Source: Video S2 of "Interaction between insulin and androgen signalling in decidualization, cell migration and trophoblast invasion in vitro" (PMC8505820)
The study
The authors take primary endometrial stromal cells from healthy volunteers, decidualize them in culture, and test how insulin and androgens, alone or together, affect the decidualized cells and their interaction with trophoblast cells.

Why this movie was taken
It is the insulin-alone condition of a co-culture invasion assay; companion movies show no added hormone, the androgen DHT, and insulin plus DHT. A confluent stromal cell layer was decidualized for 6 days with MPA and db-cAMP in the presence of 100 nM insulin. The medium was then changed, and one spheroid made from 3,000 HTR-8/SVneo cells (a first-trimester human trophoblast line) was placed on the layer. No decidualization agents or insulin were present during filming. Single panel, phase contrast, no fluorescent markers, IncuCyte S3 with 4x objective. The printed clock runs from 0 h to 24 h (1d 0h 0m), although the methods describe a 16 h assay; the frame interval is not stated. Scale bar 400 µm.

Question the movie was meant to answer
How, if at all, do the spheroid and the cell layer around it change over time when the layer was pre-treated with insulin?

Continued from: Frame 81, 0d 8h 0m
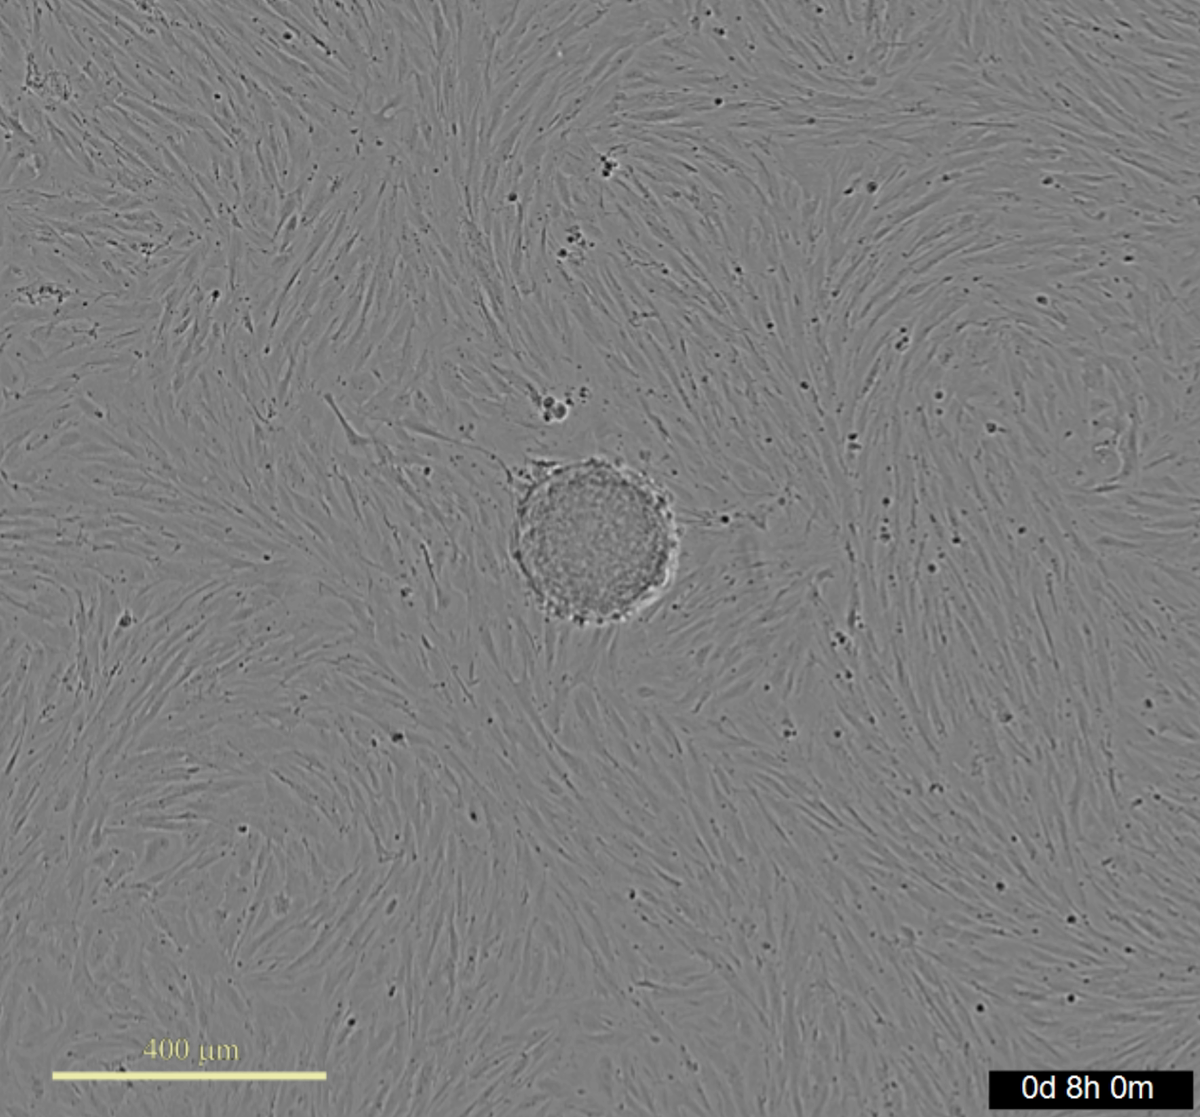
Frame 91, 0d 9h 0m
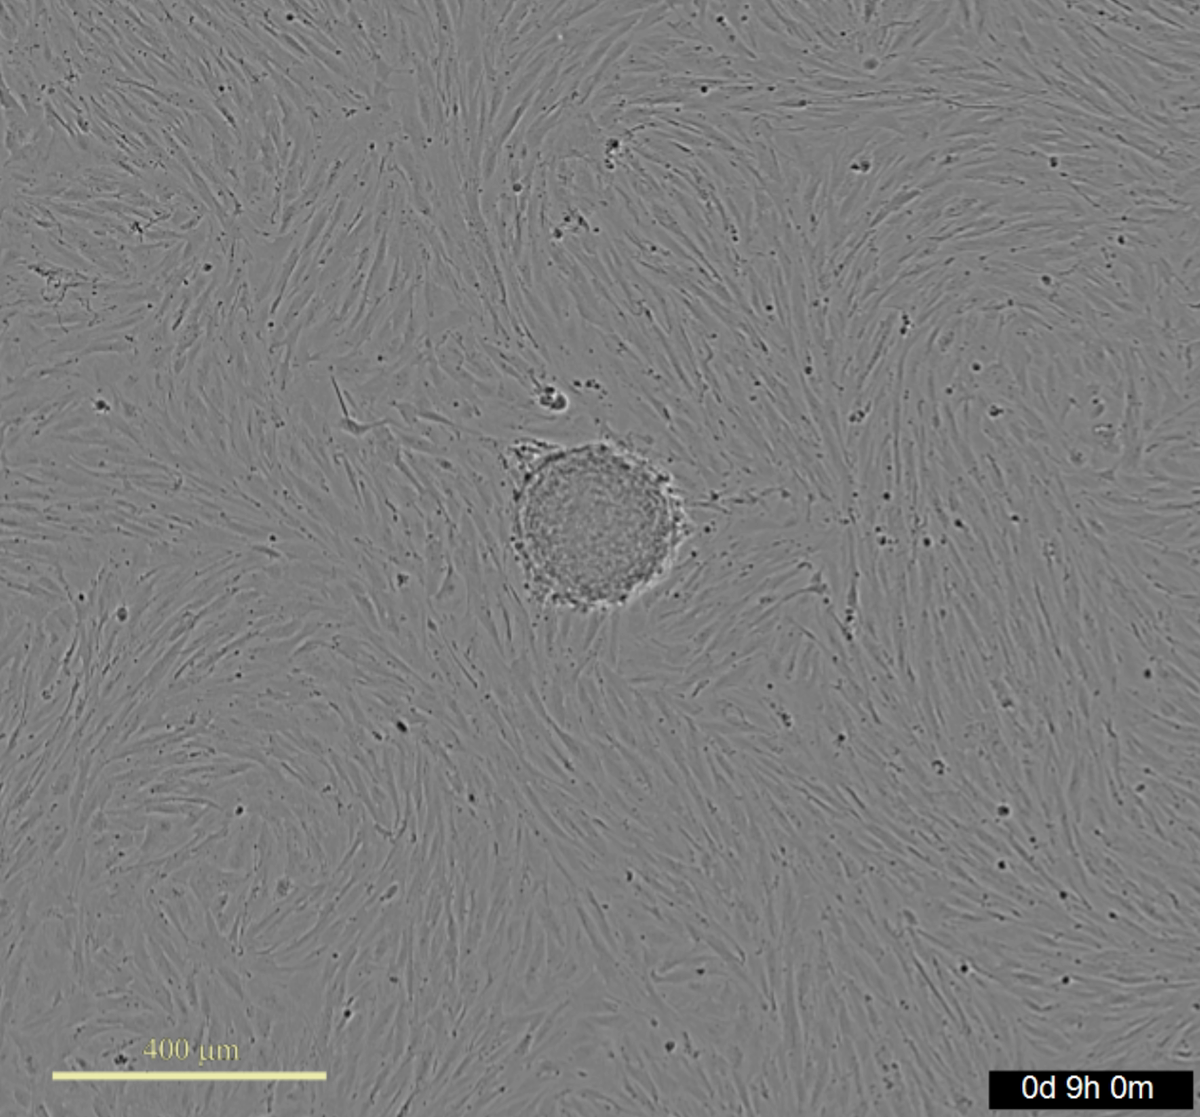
Outgrowth may be starting: the trophoblast spheroid stays within about 10 µm of its place on the stroma while its smooth outline breaks up locally. The dark angular cells on one shoulder now form a broader wedge reaching roughly 20–30 µm beyond the rim, and small points have appeared on the opposite edge, taking the width to about 250 µm. Continued widening in the same place makes a focus change a poorer explanation for the flattening suggested at 8 h. Rim cells are probably loosening from their neighbours and using actin-driven protrusions to grip the stroma, although stromal cells pulled against the rim could look similar.

Where the fine lines reach the opposite edge, the branched cell's processes now form a thin, aligned strand. Its far end lies about 15–20 µm closer to the spheroid, as tension would predict, but the earlier dark body is hard to identify.

The stroma remains continuous, with no clearing, so this is early spreading at most, not demonstrated invasion.

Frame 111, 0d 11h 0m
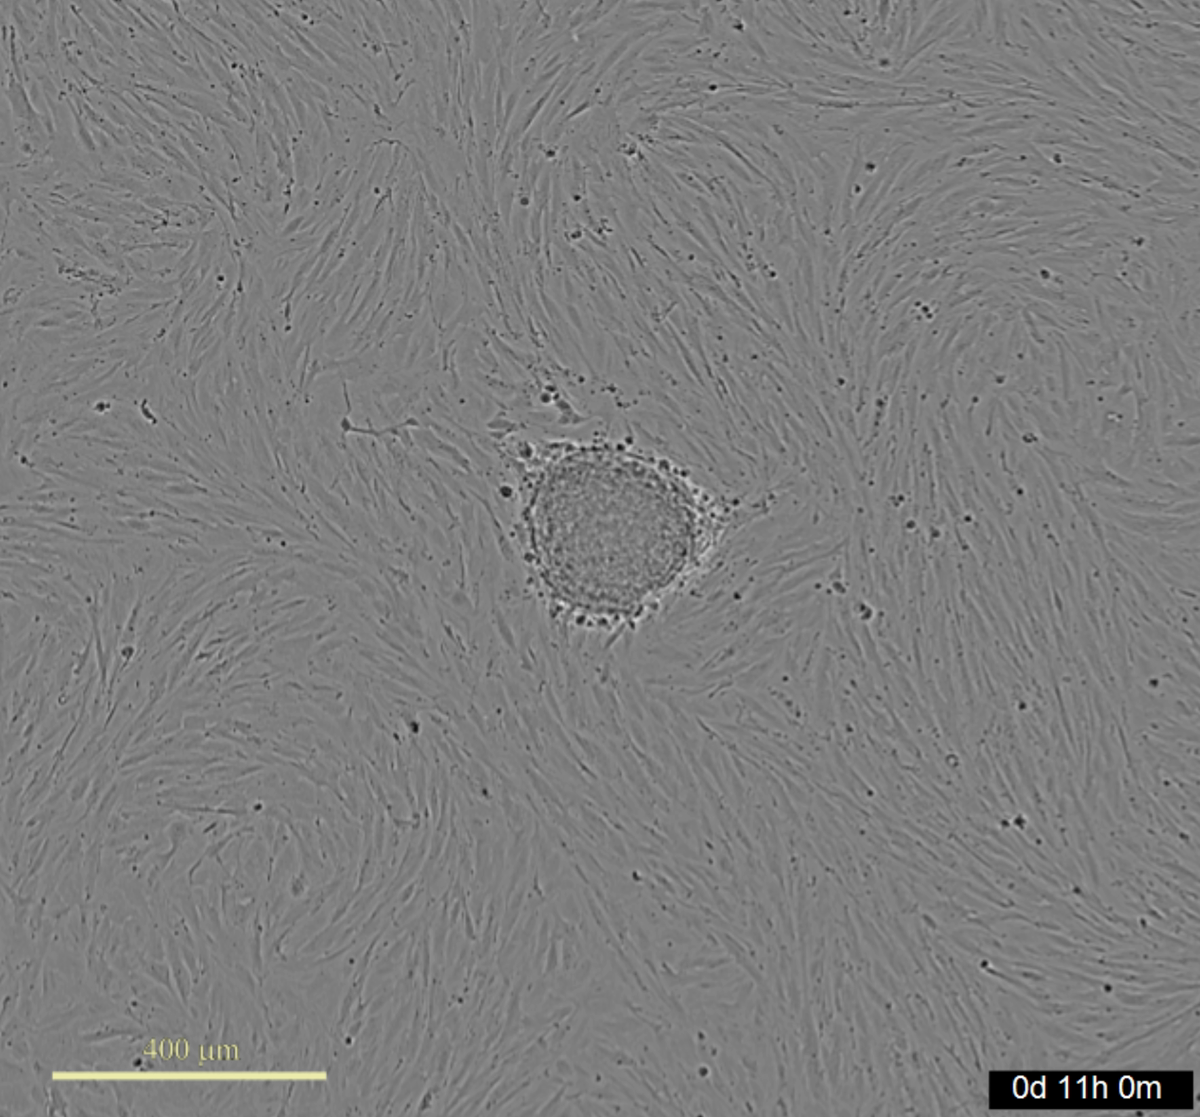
Outgrowth now looks more likely: rim cells are loosening from the spheroid and spreading onto the stroma, mainly at the two sites already in contact. The spheroid still keeps its place among the same stromal streams, so it remains anchored. Its dense core is still about 250 µm wide, but flatter material on the strand side has broadened since 10 h into a wedge reaching roughly 50 µm beyond it. The strand's far end now lies several tens of micrometres closer to the spheroid, although the general stromal sheet around the mass has not moved inward. Pulling on a few cells, by either cell type, could do this, so the wedge may include stromal cells drawn inward.

At the opposite shoulder, the compact wedge has become a looser group of angular cells. More dark rounded bodies also stud much of the rim; they could be detaching, blebbing or dying cells. Nearby, the phase-bright body seen at 8 h has lost its brightness, and an angular cell lies there among fragments. A shed cell may have settled and spread, making death alone a less complete explanation.

The stroma still shows no clear gap, so spreading is better supported than invasion.

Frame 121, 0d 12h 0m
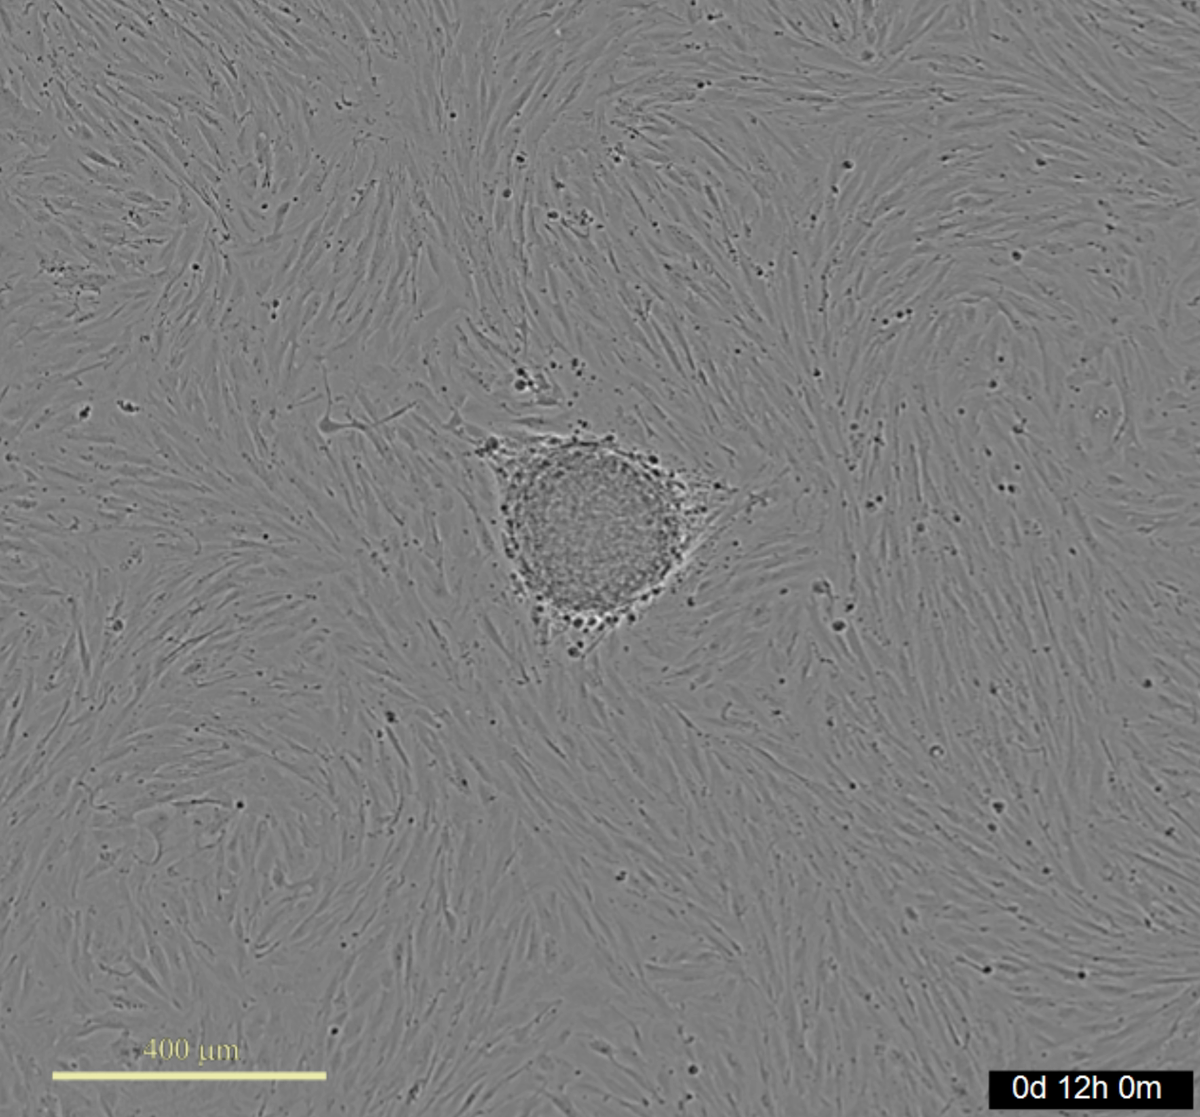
The trophoblast spheroid is now spreading from three sites rather than two, and its outline is changing from round towards triangular. It holds its place among the stromal streams, so it remains anchored. Its dense core has widened to about 265 µm with a less crisp edge, as expected if rim cells are loosening and the mass is flattening.

The shoulder group has drawn out into a tapered point, its dark tip cell about 20 µm further from the core. On the strand side, the wedge has become more fibrous and reaches roughly 70–80 µm out. A third point has appeared along the formerly beaded rim, with a rounded cell and a straight fine process at its tip. Straight to slightly concave edges between points would fit actomyosin tension strung between local adhesions, but the stroma beyond the margin shows no measurable inward pull, so any such tension is probably borne within the edge itself or by a few contacting cells.

Fine parallel processes now run alongside the shoulder, possibly stroma reorienting locally. No gap is visible, so entry into the layer is still unproven.

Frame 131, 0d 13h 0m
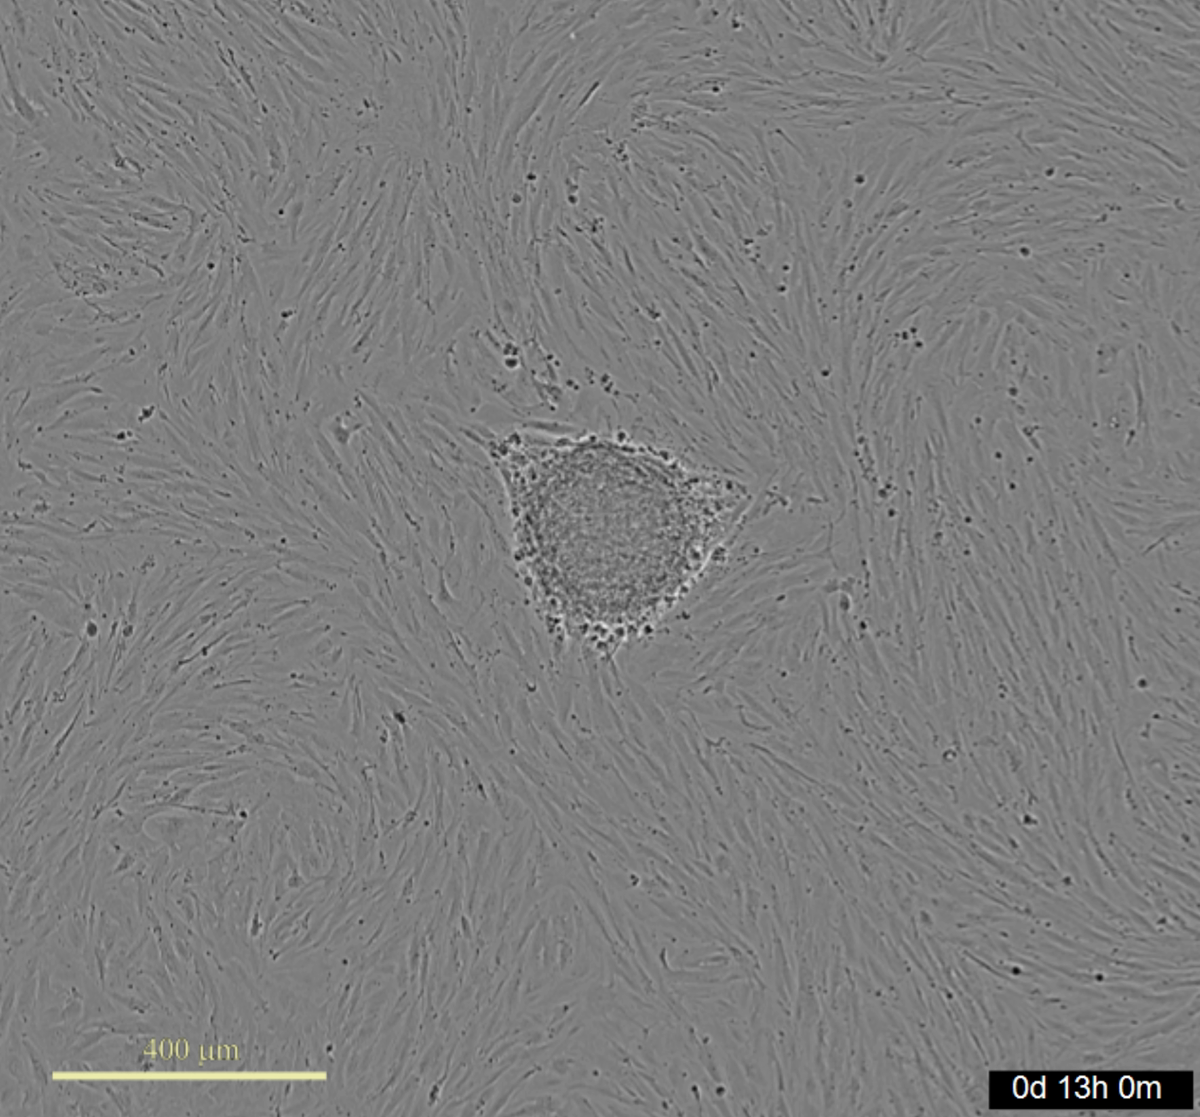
The trophoblast mass is flattening and filling in behind its attachment points, rather than mainly lengthening them. The strand-side wedge has changed from loose fibres to a packed, granular sheet continuous with the core, with its tip perhaps 20 µm further out. The core itself is harder to delimit, at about 280 µm. Cells are probably leaving its upper layers to spread on the stroma. The third point has blunted into a row of rounded cells, so that protrusion was partly transient.

Long, bright, straight to concave margins now join the points, as if the edge were held taut between adhesions. The stromal sheet just beyond is not being drawn in, however: on average it moved no more than about 2 µm this hour, and slightly outward if at all. Tension, if present, is therefore probably local to the edge. Loose fragments behave differently, and one dark rounded body moved some 60 µm away, so they are no guide to what the sheet does.

Smoother stroma beside the shoulder and the strand-side tip may be stretched thin. It is not a clear gap, so invasion remains unproven.

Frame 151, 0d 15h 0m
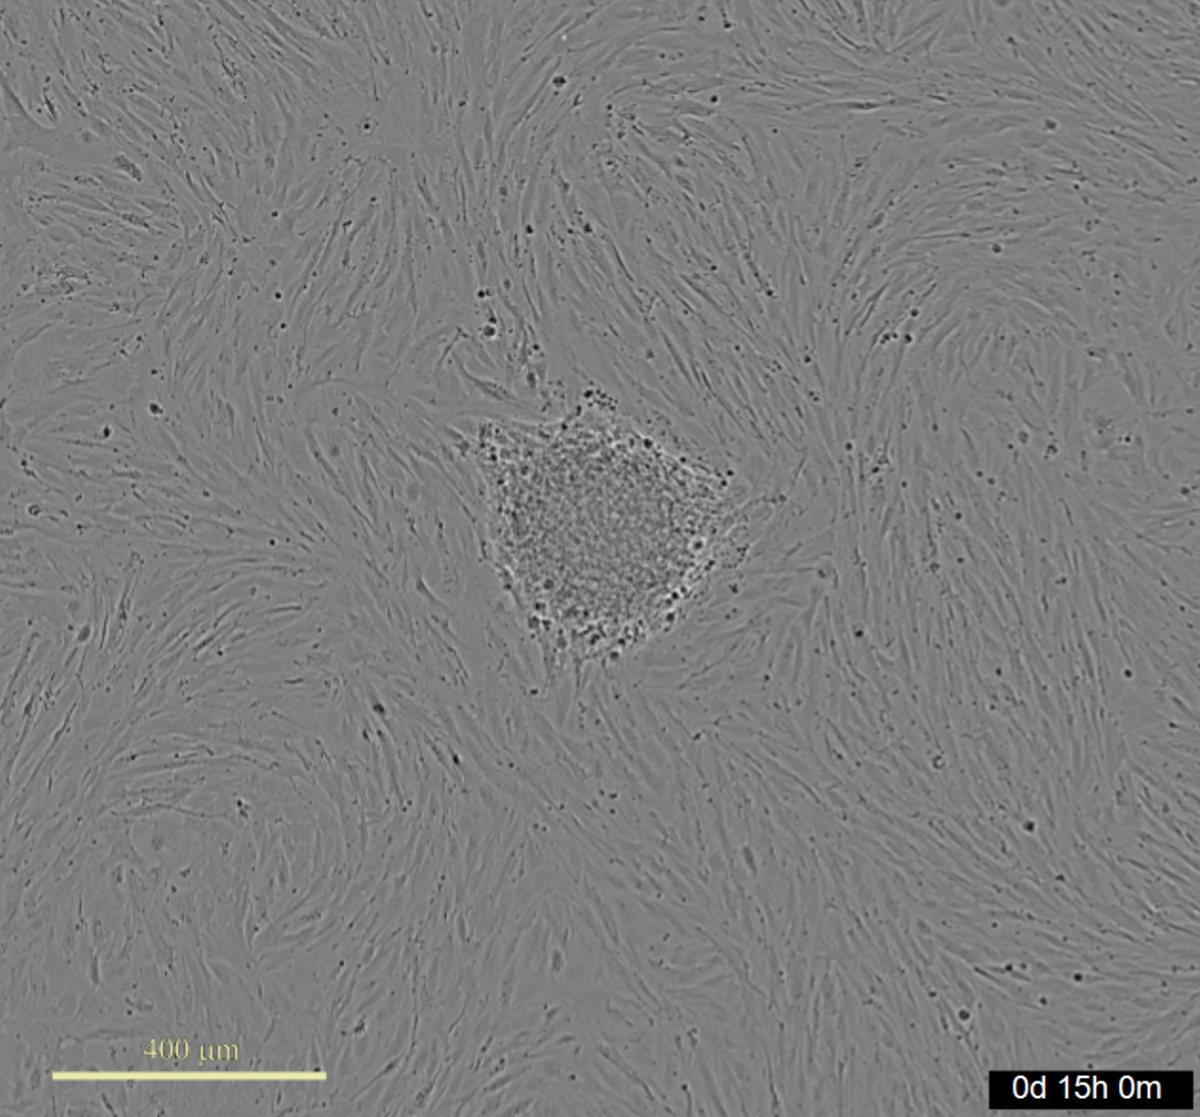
The trophoblast mass is changing from an anchored ball into a low mound that spreads on most sides, as its cells probably trade cell-cell cohesion for attachment to the stroma. Its dense region has grown from about 280 to roughly 320 µm, and core and strand-side wedge now merge into one granular texture. Most of the bright margin faded between 14 and 15 h. A focus change could dim it, but not explain the wider footprint.

Beside the shoulder, a cluster of dark rounded bodies that lay outside the rim at 13 h is now met by a new bulge. The mass probably grew out to it, although the bodies also drifted inward. The outline has become polygonal, with finer, frayed processes on the strand side.

While the margin advances on most sides, the stromal sheet a few tens of micrometres beyond it shifts on average by less than about 2 µm per hour, even though a single spindle near the shoulder moved outward. The mass is therefore not shoving the whole layer ahead of it. Its cells are probably spreading over the sheet, or displacing stroma only right at the edge; no clear gap distinguishes these.

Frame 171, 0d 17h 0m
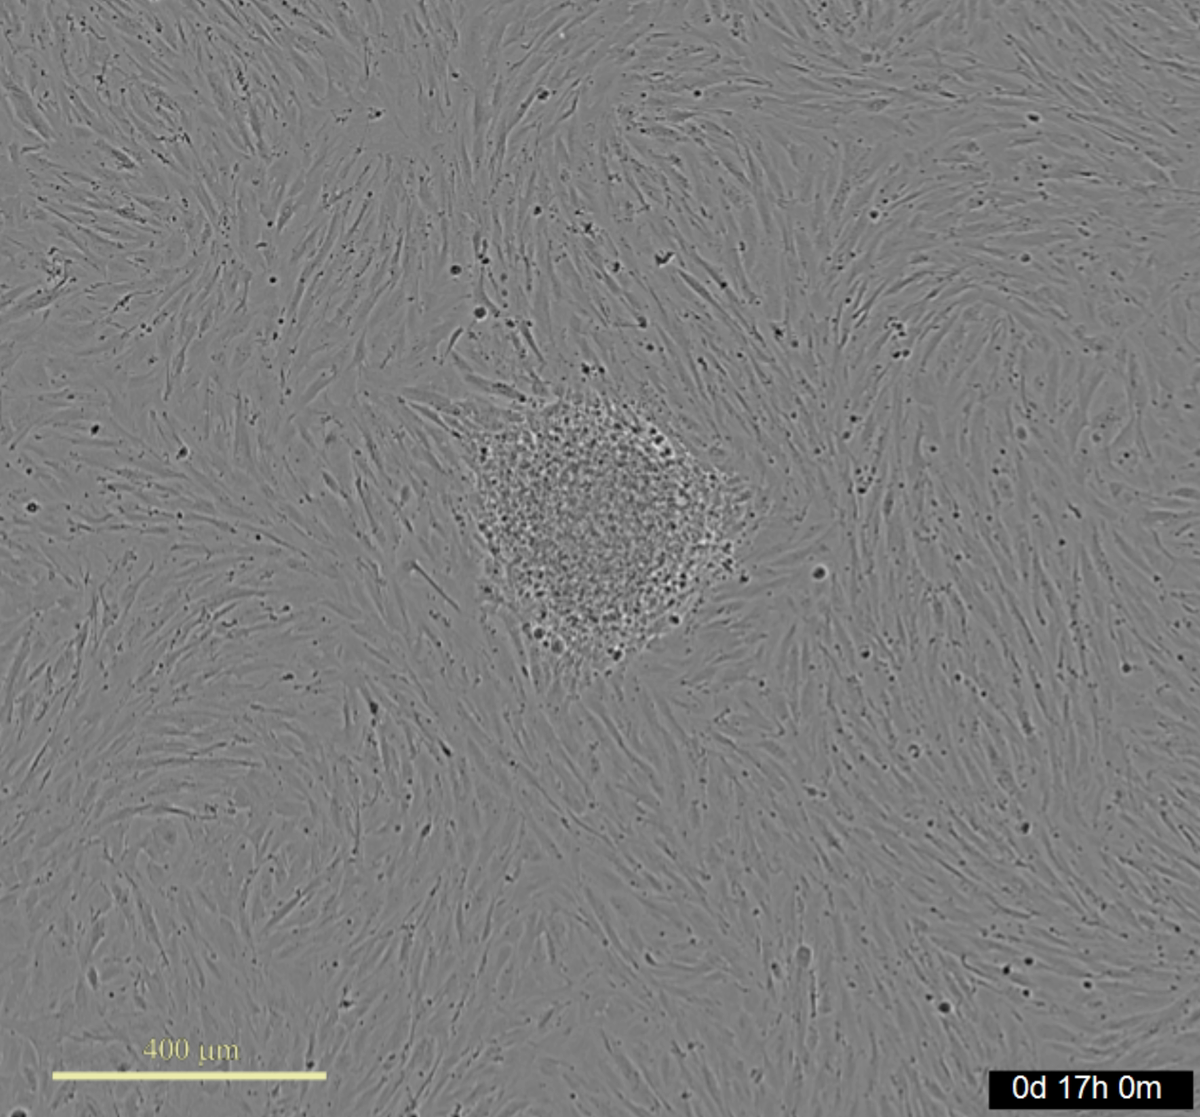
The trophoblast mass keeps flattening, now more by filling in between its contacts than by extending them. Its whole footprint has widened by a few tens of micrometres, to roughly 400 µm, with the margin opposite the strand side advancing mainly in the last hour. The strand-side front became pointed at 16 h, then blunted into granular material without reaching much further. The bright rim is largely gone and cell-sized grains are clearer near the edge, as expected if trophoblast cells are leaving upper layers and the mound is thinning.

Beyond the shoulder, slender spindles form a tapered fan reaching about 100 µm past the mass. They could be migrating trophoblast, which can look fibroblast-like, or stroma pulled into alignment.

The dark cluster that the bulge met at 15 h is now smaller and about 30–40 µm outside the mass, so it was probably loose or displaced rather than incorporated. The stroma still shows no clear gap: spreading is well supported, penetration is not.

